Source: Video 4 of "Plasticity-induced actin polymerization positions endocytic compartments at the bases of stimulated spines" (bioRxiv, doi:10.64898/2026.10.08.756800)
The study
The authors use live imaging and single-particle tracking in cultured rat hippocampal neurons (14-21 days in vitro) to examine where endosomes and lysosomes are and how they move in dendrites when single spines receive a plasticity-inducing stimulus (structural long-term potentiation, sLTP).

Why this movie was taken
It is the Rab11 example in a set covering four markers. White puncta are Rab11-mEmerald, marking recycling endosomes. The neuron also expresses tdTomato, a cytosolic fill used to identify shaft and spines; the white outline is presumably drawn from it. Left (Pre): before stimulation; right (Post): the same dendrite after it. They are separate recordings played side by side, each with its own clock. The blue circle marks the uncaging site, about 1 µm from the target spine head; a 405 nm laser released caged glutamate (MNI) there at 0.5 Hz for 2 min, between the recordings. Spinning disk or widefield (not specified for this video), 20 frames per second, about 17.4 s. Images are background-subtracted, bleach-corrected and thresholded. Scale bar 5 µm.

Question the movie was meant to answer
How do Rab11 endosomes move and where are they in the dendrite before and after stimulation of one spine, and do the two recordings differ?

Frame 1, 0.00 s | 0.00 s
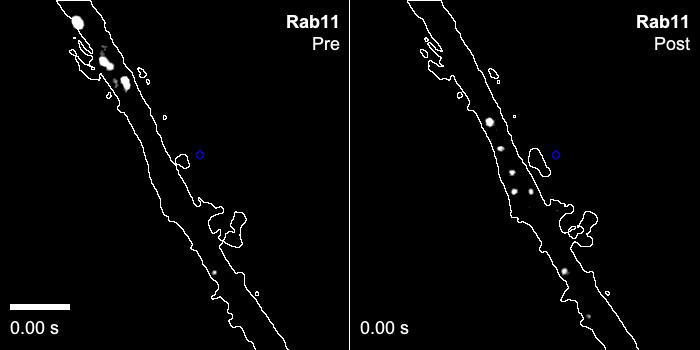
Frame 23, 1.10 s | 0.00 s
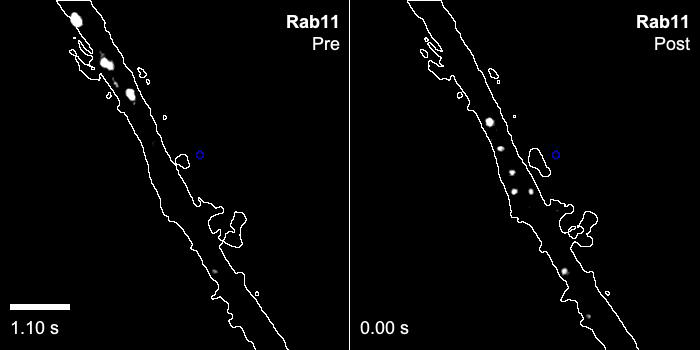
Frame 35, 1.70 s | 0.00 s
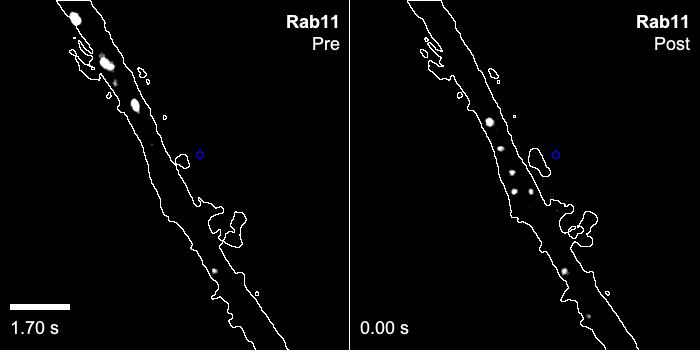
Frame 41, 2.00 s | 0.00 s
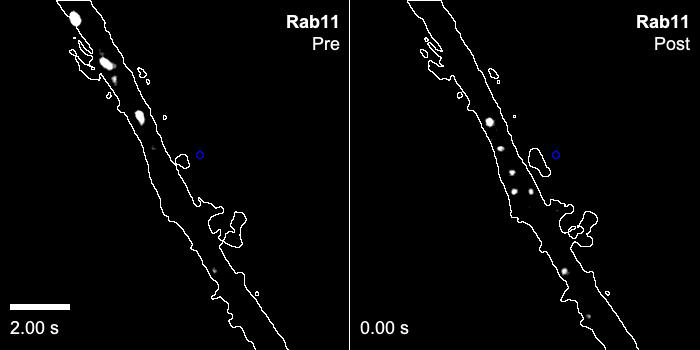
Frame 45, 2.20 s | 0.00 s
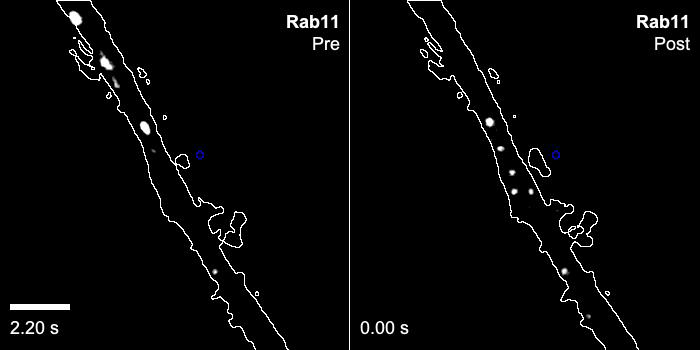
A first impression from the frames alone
Runs near the target spine disappear after stimulation, while transport continues farther along the same dendrite. Frames: before glutamate, one large and two small Rab11 carriers run into the zone within about 5 µm of the head, and both small ones go past the spine. After glutamate, four small puncta hold position there for the whole 17.4 s and no carrier is seen running in. Runs up to about 5 µm/s and reversals continue outside the zone, so the dendrite has not lost transport as a whole. Inference: a local change at the stimulated spine, such as calcium-dependent motor detachment, actin growth or tethering, could halt recycling endosomes where membrane is needed. Alternative: few carriers and a chance lull.

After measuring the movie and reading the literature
Endosomes stop beside a newly stimulated spine
After one dendritic spine is stimulated, endosomes in the shaft beside it stand still while some keep running farther along; this is real, but it is exactly what the source paper reports, plots by distance and traces to actin growth.

In this dendrite, recycling endosomes travel through the shaft beside a spine before it is stimulated and stand still there afterwards. Before glutamate, a large carrier enters at up to about 4 µm/s and parks about 2 µm short of the spine, and two small ones run in at 2.0-3.6 µm/s and pass it, one only faintly and one only just. Afterwards four puncta 2.4-3.3 µm from the spine are found in every frame and shift by at most 0.12 µm. Three gaps around them, with signal in 49, 23 and 7 of 174 frames before, have signal in 2, 0 and 0 of 176 after. Farther along, runs of 2.3-5.0 µm/s continue, one of them faint, so the measurement can see moving carriers.

The first reader's account needs three trims. The large carrier had stopped beside the spine before any stimulus. A large punctum at the zone edge ran out at the start of the second recording. A small carrier was still heading inward, about 5 µm away, when it ended. One 17 s recording could be a lull.

The other movies make a lull unlikely. In 5 of 5 stimulated movies (Rab4, Rab7, Rab11) no track within 2 µm of the spine base moved afterwards: 0 of 19, against 8 of 9 before. In the one mock movie, 2 of 2 still moved. Two results count against the simplest reading. Activity also fell far from the spine in three of the five, so a strictly local stop is clear here but not everywhere. Bright signal near the spine also doubled in the mock, so these movies alone do not show that stimulation gathers endosomes.

The cause is not visible in this movie, which has no actin channel or drug. The source paper supplies those tests and reports this finding as its main result: loss of Rab11 transport, deepest under the spine and gone at the outer segments, in tracks that appear to be from this dendrite, with a mock control. Latrunculin A prevents the stop and jasplakinolide imitates it; it lasts 30 minutes. Raised actin does not stop every carrier, since one still runs inside the marked region in the Rab11 actin example. Myosin tethering versus crowding is left open, and I found no test of motor detachment or NMDA receptor block.

The nearest earlier paper I opened, PMC11326776, showed the same effect for receptor vesicles; PMC6669925 showed lysosomes stalling at actin patches. The observation is real and the inference reasonable, but nothing new is left beyond a weak hint that carriers turn back 9-12 µm away.

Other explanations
1. Chance lull: not excluded by this movie alone (three entries then none, Poisson P about 0.05; two passages then none, about 0.14; my arithmetic). Hard to keep with 5 of 5 movies and n=9 per marker. About 5%.
2. Light damage: mock keeps moving in 1 of 1 movie (Rab4) and, in the paper, in 5-6 experiments per marker including Rab11. About 2%.
3. Threshold hiding faint carriers: display ranges identical Pre and Post, and a faint carrier is seen outside the zone. About 2%; the very faintest could still be missed.
4. Drift or focus: the still punctum near 25.5 µm is in both halves. About 1%.
5. Dendrite-wide slowing, deepest near the spine, rather than a purely local stop: the outside drops above fit it in three of five movies; the main movie and Fig S2D (normal at the outer segments) do not. About 15% as a contributing part.
6. Calcium-dependent motor detachment as main cause: untested; searching the paper for NMDA, APV, AP5 and detach found no such experiment. Rescue by latrunculin A speaks against it. About 10%.
7. Myosin tether versus passive crowding: left open by the authors; my data cannot separate them.

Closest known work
Source preprint 10.64898/2026.10.08.756800 (opened): same dendrite, same claim; nothing is left as new.
PMC11326776 (Wong 2024 eLife, opened by passages), nearest earlier paper: single-spine uncaging reduces active transport of GluA1 vesicles near the spine through shaft actin. Same stimulus, cell type and effect; cargo is GluA1 vesicles, not Rab11 endosomes.
PMC6669925 (van Bommel 2019, opened by passages): dendritic lysosomes stall at shaft actin patches, by passive barrier plus myosin Va tether; lysosomes at existing patches, no uncaging found in the passages. It cites Goo 2017 (not opened) for lysosomes stalled at spine bases by local stimulation.
PMC10914971 (not opened, listing only): chemical LTP confines BDNF mRNA under spines; different cargo and stimulus.

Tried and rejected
Kymograph change per band failed in the main movie: 13.2-19.2 µm rose from 3.66 to 4.28, because flicker of bright still puncta counts as change. The whole-zone activity index is weak in the main movie (0.25 to 0.12) because the large carrier was already parked. The automatic tracker undercounts: it finds 1 of the 2 passages I see in the main movie before stimulation and 0 of the visible fast passages in Video 7, so the 6 crossings before is a floor; fragments also mean the counts are not independent carriers. Its outside tracks (for example 4 of 5 moving after in the main movie) include noise fragments and were not used for speed. The far still punctum gives a rms 1-s displacement of 0.157 µm POST, inflated because another carrier passes over it, so it was not used as a stillness control. The idea that stimulation made the stop site is weakened at one place: the parked PRE carrier and a still POST punctum both sit near 13.9 µm.

